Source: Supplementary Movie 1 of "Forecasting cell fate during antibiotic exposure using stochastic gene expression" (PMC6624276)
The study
The authors film single Escherichia coli cells (MG1655) on agarose pads containing a lethal antibiotic dose. They record when each cell dies and compare this with the activity of a chosen promoter before exposure, for 15 promoters.

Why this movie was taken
It is the example for one reporter, PgadX-cfp, on a plasmid; GadX is a transcription factor controlling pH-inducible genes. Cells are on 50 µg/ml carbenicillin at 32 °C, imaged at 100× every 5 min for 5 h. Cyan is CFP (gadX promoter activity); red is propidium iodide, which marks dead cells. A: percentage of the population dead against time (0% at top; shading, standard deviation across positions); the red dot is the current time. B: example field, phase image with cyan and red overlaid. C: heatmap of percentage dead (purple 0, red 100) against time, in tenths of cells ranked by initial fluorescence, brightest on top; a white bar marks time. D: CFP at t = 0 only; each cell is removed when it dies. A and C are precomputed plots. No scale bar.

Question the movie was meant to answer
Is there any relationship between a cell's initial reporter fluorescence and when it dies under carbenicillin?

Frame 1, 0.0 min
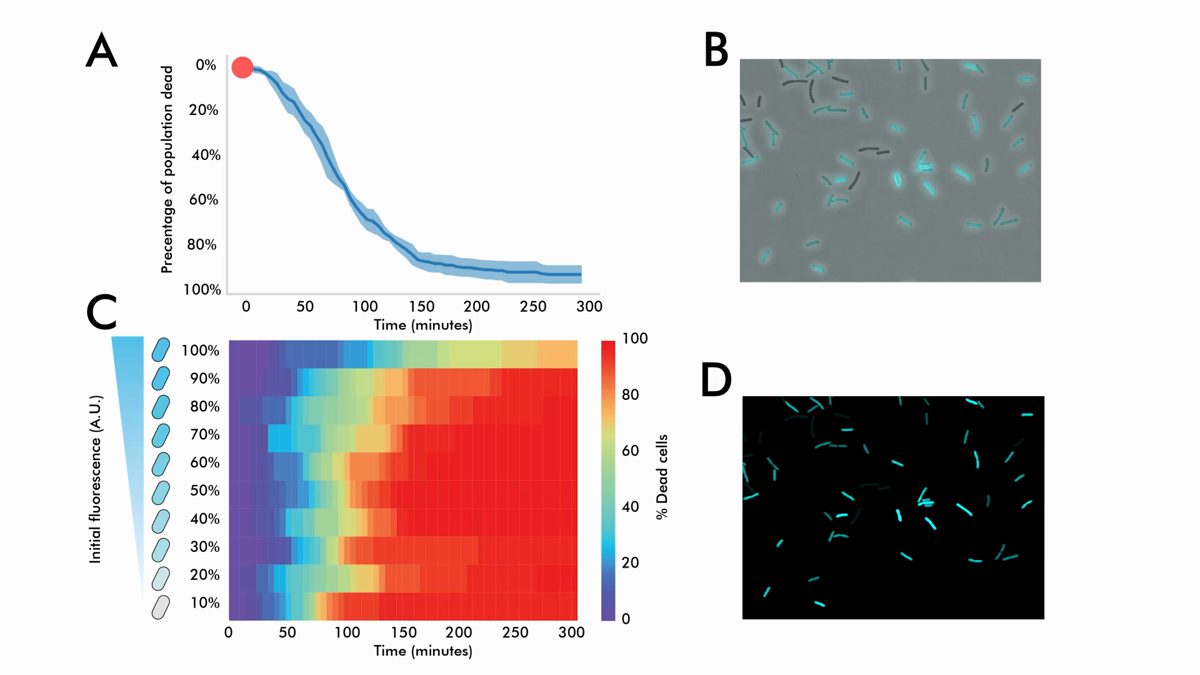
These genetically identical E. coli are about to reveal whether a difference in gene expression that already exists between them goes with how long each one survives. A growing cell continually cuts and rebuilds its peptidoglycan wall, which holds in turgor pressure. Carbenicillin, a β-lactam, acylates the penicillin-binding proteins that cross-link new wall, so in E. coli generally, growth under the drug weakens the wall until the cell lyses. Propidium iodide then enters through the failed envelope and binds nucleic acid.

GadX activates acid-resistance genes, including the glutamate decarboxylase system, and tends to be more active as growth slows. CFP reports past gadX promoter activity, although plasmid copy number and dilution by growth probably contribute to it too.

At time zero the population is alive: the rods are intact, none shows propidium iodide, and the death curve sits at 0%. Expression is already very uneven, with strongly CFP-positive cells lying near others with almost none. Several of the dimmest cells are long, perhaps because they are growing faster and diluting CFP, but one frame cannot show growth rate. The precomputed heatmap summarises the whole run, and its brightest tenth is the slowest to die; the field itself has yet to show any death.

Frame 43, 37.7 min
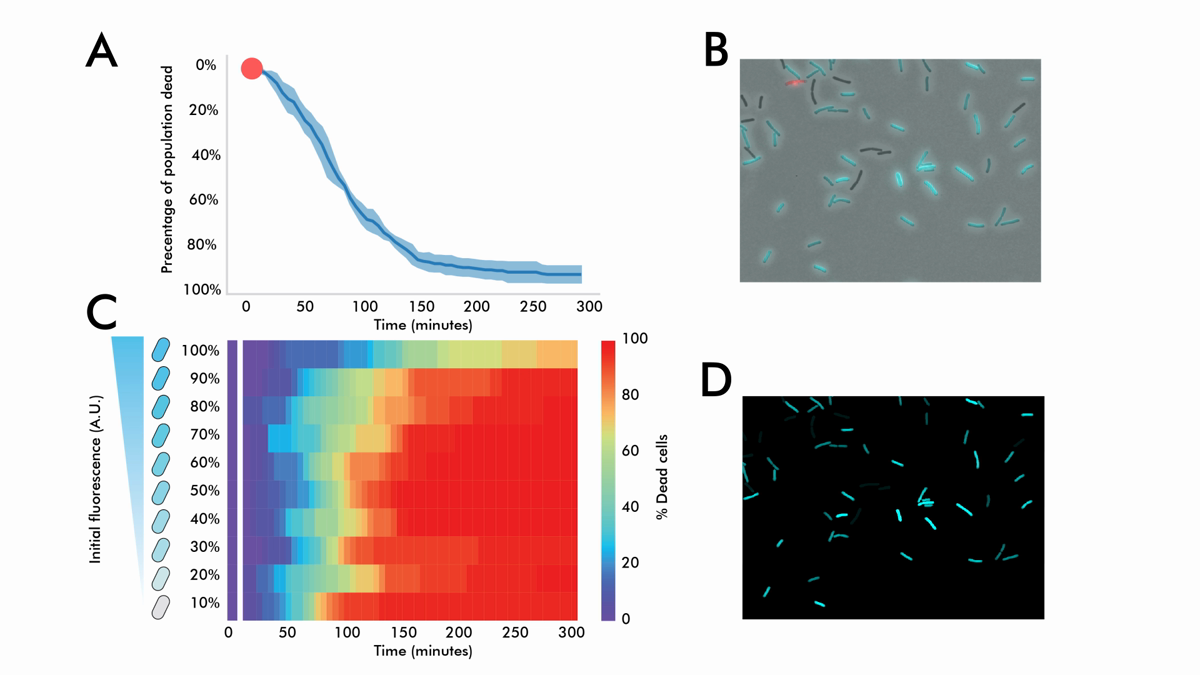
The drug has produced its first visible casualty: one long, weakly CFP-expressing cell in the upper-left group has lost its envelope barrier, because propidium iodide now marks it. Its signal looks diffuse and its rod outline is no longer distinct, which suggests lysis with nucleic acid spilling out rather than a small leak, though the detail is limited. The plots' own time markers put this at roughly 5–10 min of exposure, not 38.

Almost every other cell remains an intact rod without propidium iodide, and the death curve has barely left zero. This lag fits the way β-lactams kill: inhibiting cross-linking is not lethal at once, and a cell probably has to keep cutting and extending its wall until a weak spot gives way to turgor. The first cell may have been growing quickly or building a septum, or it may already have been damaged. Its low CFP fits earlier death of low expressers, but other dim cells, including its close neighbours, are still alive, so one death cannot establish the relationship.

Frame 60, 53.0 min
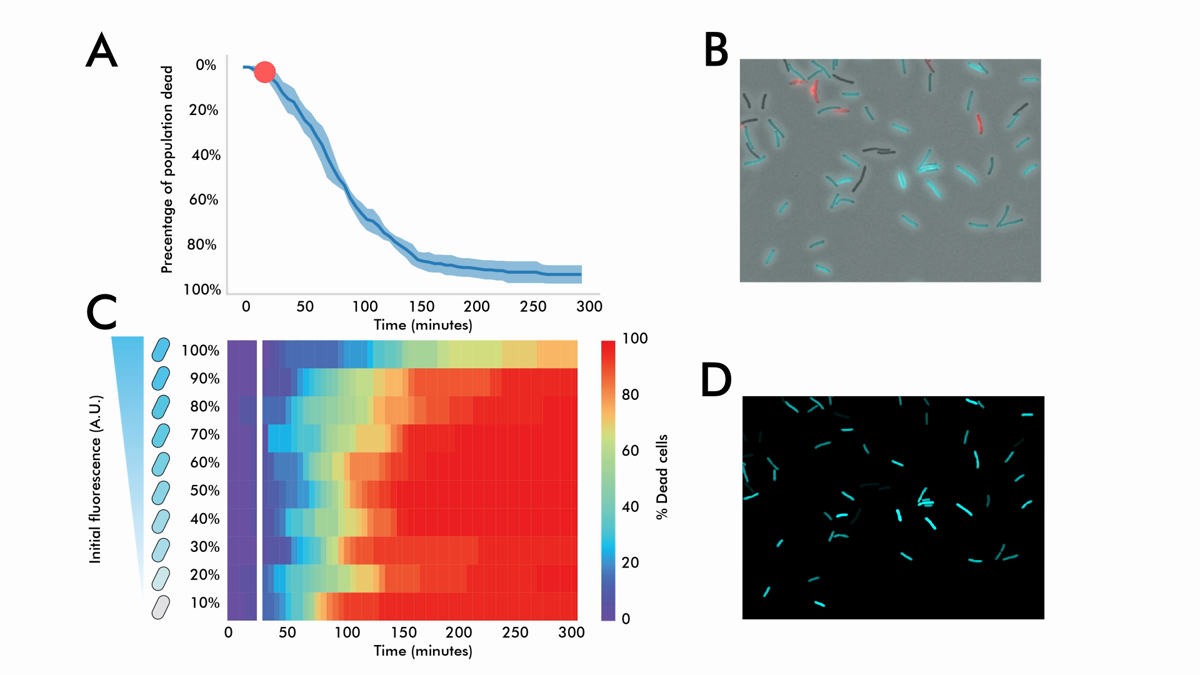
Carbenicillin killing is spreading from the first casualty to cells with more gadX expression. In the upper-left group, a weakly CFP-expressing neighbour becomes propidium iodide-positive, as does a moderately CFP-positive cell just below it, which also drops out of the initial-CFP panel. One image later a clearly CFP-positive cell in the right-hand group fills with dye, and a cell cut by the upper edge loses its CFP and begins to take up dye faintly. The plots' markers put this at roughly 15–20 min of exposure, with only a few percent of the population dead.

The scattered timing suggests each cell reaches its own point of wall failure, though lysis of neighbours in one group may also reflect shared ancestry or growth state. Low gadX expression is therefore not required for early death, so the first cell's low CFP was weaker evidence than it looked. Several very dim cells near the centre remain intact and seem slightly longer, consistent with continued growth that the drug can exploit, while the brightest central cluster has no propidium iodide.

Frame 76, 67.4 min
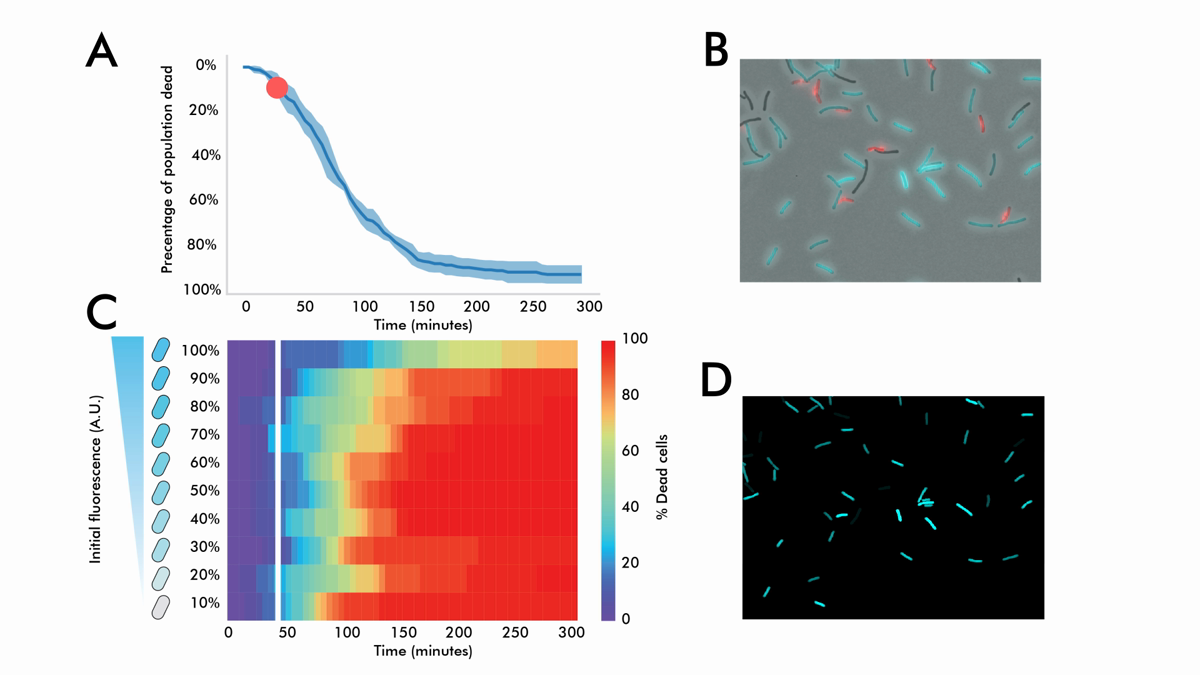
Carbenicillin killing is moving from isolated casualties toward the steep phase: by the plots' markers, which disagree slightly (roughly 25–40 min), about a tenth of the population is dead. One of the paired, very dim central cells takes up propidium iodide first, while the dye strengthens in the upper-edge cell that had already begun to fail. A moderately CFP-positive cell in the lower-right group follows, losing its CFP while the dye is still faint, and then one in the left-central group.

The dim partner beside the first of these and the curved dim cell below stay intact, and the curved cell looks longer. They probably keep inserting wall that cannot be properly cross-linked, which would bring them closer to rupture. Touching partners failing at different times suggests that, beyond a shared environment and similar expression, local wall defects or cell-cycle stage also set the moment of lysis.

The brightest central cluster remains propidium iodide-negative. Across the population, though, early deaths are not ordered by gadX expression: the 70% tenth has already jumped ahead of several dimmer ones. Any protection so far is a tendency, clearest at the bright extreme, not a threshold.

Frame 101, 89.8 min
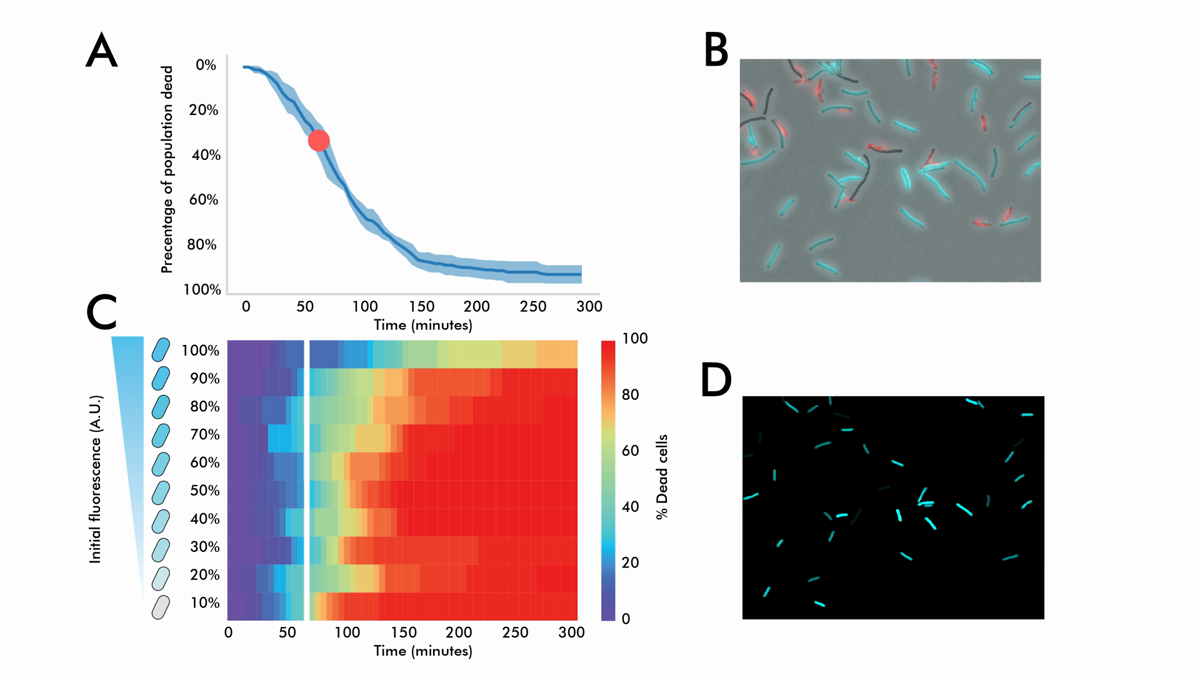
Carbenicillin killing has entered its steep phase: by the plots' markers, about 60–65 min into exposure, the dead fraction has risen from about a tenth to about a third. Enough cells have now probably extended poorly cross-linked wall to the point where turgor breaks it. Propidium iodide newly marks cells in the left-hand, upper-left and upper-edge groups and a moderately CFP-positive cell at lower right. It also appears in members of the brightest central cluster, one of which exchanges its CFP for dye within a single 5 min step, so the brightest group is no longer free of lysis.

Small protrusions appear on several of these cells shortly before the dye, including ones in the left-hand group, at the upper edge, at lower right and in the cluster. They fit membrane pushing through gaps in the wall ahead of rupture.

Survivors are still growing. The dim central partner and the curved cell remain intact, and a bright cell right of centre has clearly lengthened, so high CFP does not mean growth arrest. Elongation without evident division is consistent with blocked septation.

The extremes have separated: roughly half of the dimmest tenth is dead, against about one in seven of the brightest. Intermediate tenths remain poorly ordered. This strengthens an association, but growth rate could still underlie both CFP level and survival.

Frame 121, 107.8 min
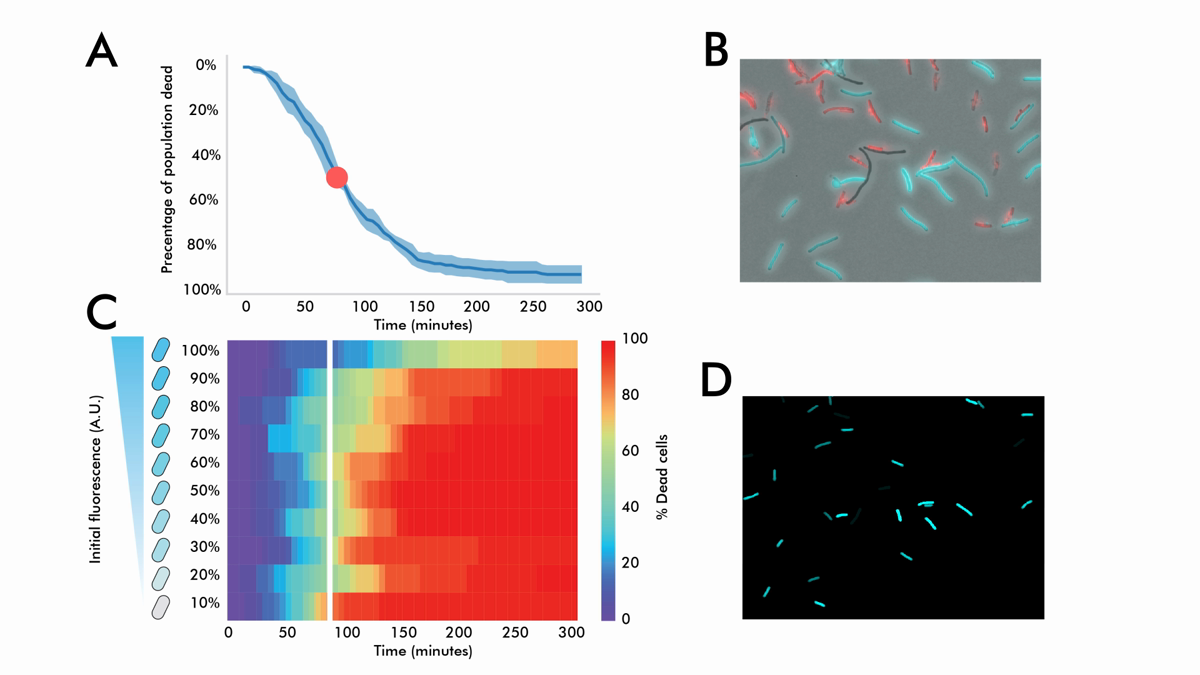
Carbenicillin has now killed about half the population, only about 15–20 min of exposure after a third was dead (about 80–85 min by the plots' markers). Propidium iodide newly marks CFP-positive cells left of centre and in the upper and right-hand groups, along with very dim cells at upper left and upper right. Several pass through a visible bulge first: one right-hand rod collapses into a round, CFP-filled body and takes up dye two images later, and a cell left of centre has just ballooned while keeping its CFP. Membrane is probably escaping through the weakened wall and holding for a few minutes before it breaks. Another member of the brightest central cluster drops from the initial-CFP panel.

The extremes diverge further: about four-fifths of the dimmest tenth is dead, while the brightest has stayed at about one in seven. Between them the 90% tenth lags, but the middle tenths overlap and the 20% tenth is dying no faster than they are.

The dim central partner, the curved dim cell and an arching dim cell at left have kept lengthening without lysing. They are exceptions for low expressers, and argue against fast elongation alone setting early death; they may be tolerating weakened wall, or simply not yet have failed. Bright survivors also lengthen, so protection probably isn't complete growth arrest.

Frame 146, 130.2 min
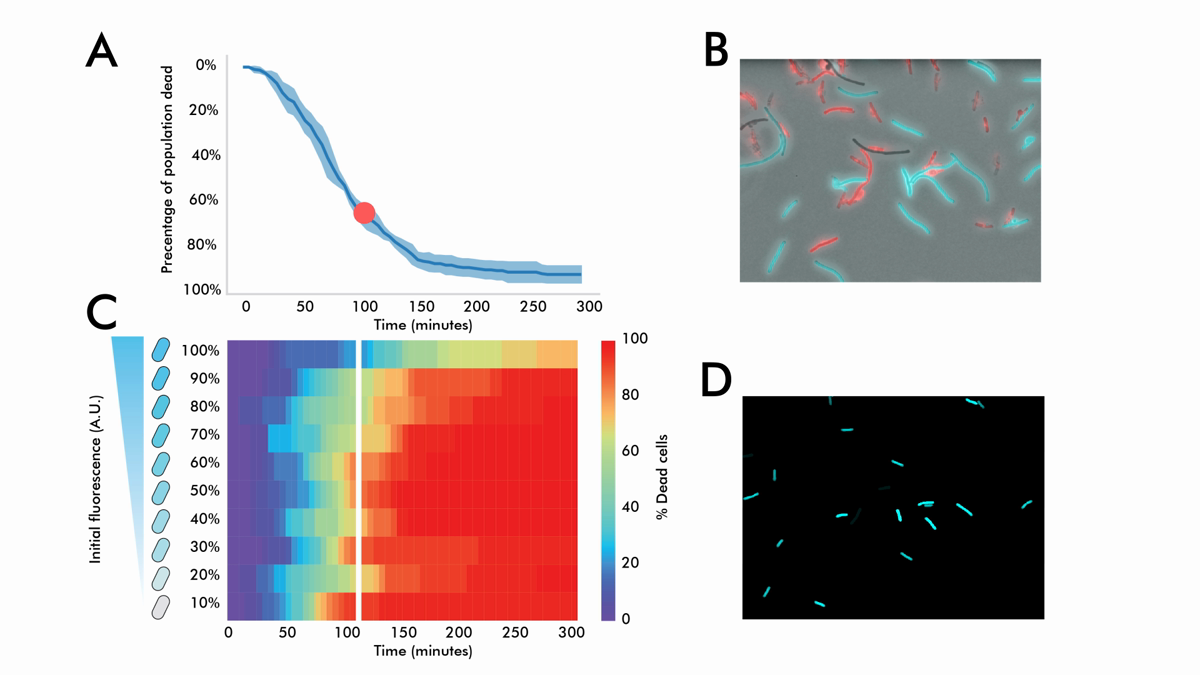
Carbenicillin has now killed about two-thirds of the population, and the dead fraction is rising slightly more slowly (about 100–110 min of exposure by the plots' markers). The pool of cells still close to rupture is probably shrinking.

The very dim, curved central cell finally takes up propidium iodide along its whole length after prolonged elongation, so its wall failure was delayed rather than avoided. Its touching dim partner stays intact. CFP-positive cells in the left-hand and lower-left groups also lose their envelope barrier, each after carrying a bulge, and propidium iodide spreads within the brightest central cluster, where another member bulges and fills with dye. A CFP-positive cell at the right edge abruptly swells in the middle but keeps its CFP, possibly membrane bulging through weakened wall.

Dimmer cells continue to leave the initial-CFP panel, and its remaining members are mostly bright. The dimmest tenth is almost entirely dead, against about a fifth of the brightest. The 20% tenth still lags the 30% tenth, so high gadX expression goes with later death on average but predicts individual fates poorly, and doesn't show that GadX itself protects.

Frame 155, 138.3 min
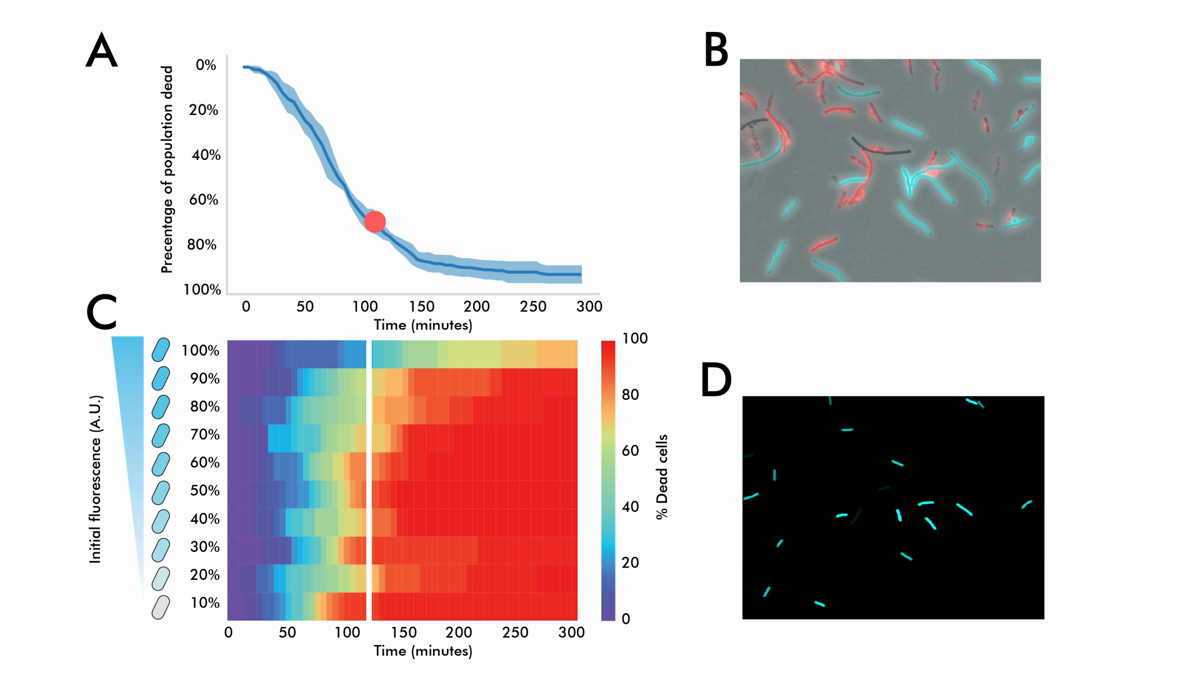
Carbenicillin keeps killing at a slowing pace, taking the dead fraction to about 70% (about 110-120 min of exposure by the plots' markers). In the left-hand group, a CFP-positive cell loses its CFP and fills with propidium iodide between consecutive images. This suggests sudden envelope rupture, with soluble CFP escaping as the dye enters. In the central group, a CFP-positive cell with a bulging end collapses to a faint remnant with little propidium iodide, probably because much of its contents, DNA included, was expelled. A long, very dim cell at the upper edge also becomes propidium iodide-positive.

The dim central partner and the arching dim cell still hold out. The swollen cell at the right edge keeps its CFP, so a deformed wall need not rupture at once. The initial-CFP panel barely changes, so it may lag or follow founders whose relatives survive. Across the population, the brightest tenth remains mostly alive, but bright individuals are clearly still vulnerable.

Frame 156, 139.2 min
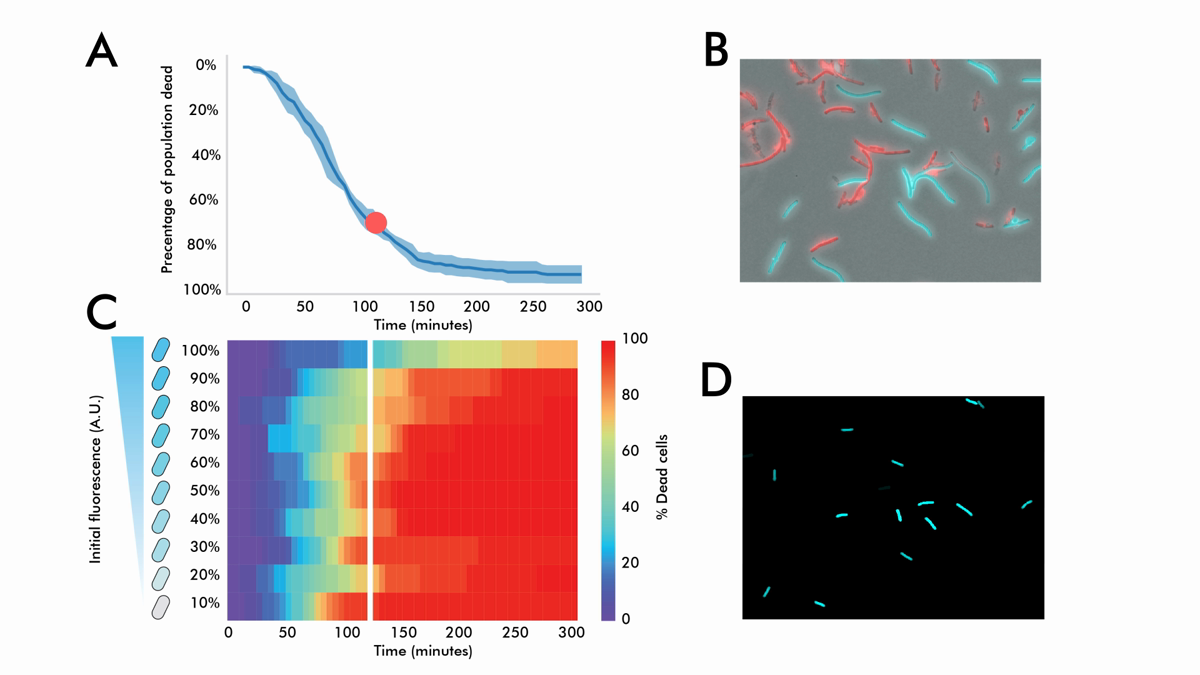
Carbenicillin has now broken the long, dim holdouts. The central partner and the arching cell at left both take up propidium iodide along their length, so their long survival was delayed wall failure rather than escape. The CFP-positive cell below the arching one fails in the same step, exchanging CFP for propidium iodide. Three deaths at very different gadX expression levels show again how poorly expression predicts an individual's time of death.

The long, curved cell right of centre loses much of its CFP, especially toward its upper end, without clear propidium iodide, while nearby cells stay bright. It is probably leaking cytoplasm through an early breach, although death isn't yet confirmed. A CFP-positive rod at lower left develops a small mid-cell bulge, perhaps where its wall is weakest.

The population curve barely moves from about 70% dead. The initial-CFP panel still shows a faint founder at the central partner's position yet drops one whose matching cell looks intact, so it does not match these visible deaths exactly.

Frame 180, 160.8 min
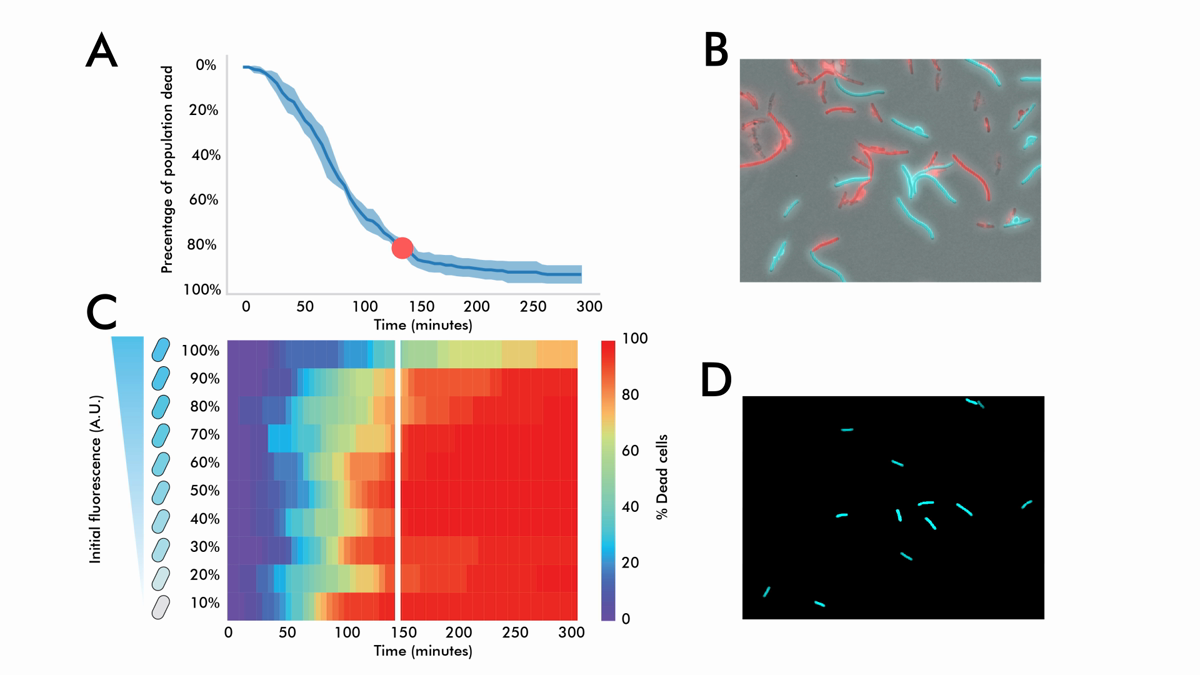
Carbenicillin has now killed about four-fifths of the population (roughly 135-145 min of exposure by the plots' markers), and the remaining deaths come increasingly from cells with higher gadX expression. The long, curved cell right of centre, which had already lost much of its CFP, takes up propidium iodide faintly and then brightly along its length. This confirms the suspected breach: soluble protein leaked out first, and the dye then bound nucleic acid that stayed inside a largely intact rod. In the upper-right corner, dye also appears in the cell lying against a bright filament, which itself keeps its CFP.

A bright rod in the upper-central area abruptly develops a rounded bulge but keeps its CFP, as do the bulged cells at lower left, lower right and the right edge. Their membranes are probably protruding through wall gaps without yet rupturing.

The brightest tenth is nearly 40% dead, while most other tenths are about three-quarters dead or more, so high expression delays rather than prevents killing. The initial-CFP panel drops founders near the cells lost earlier, which supports a lag, and it still shows one matching the dead curved cell.

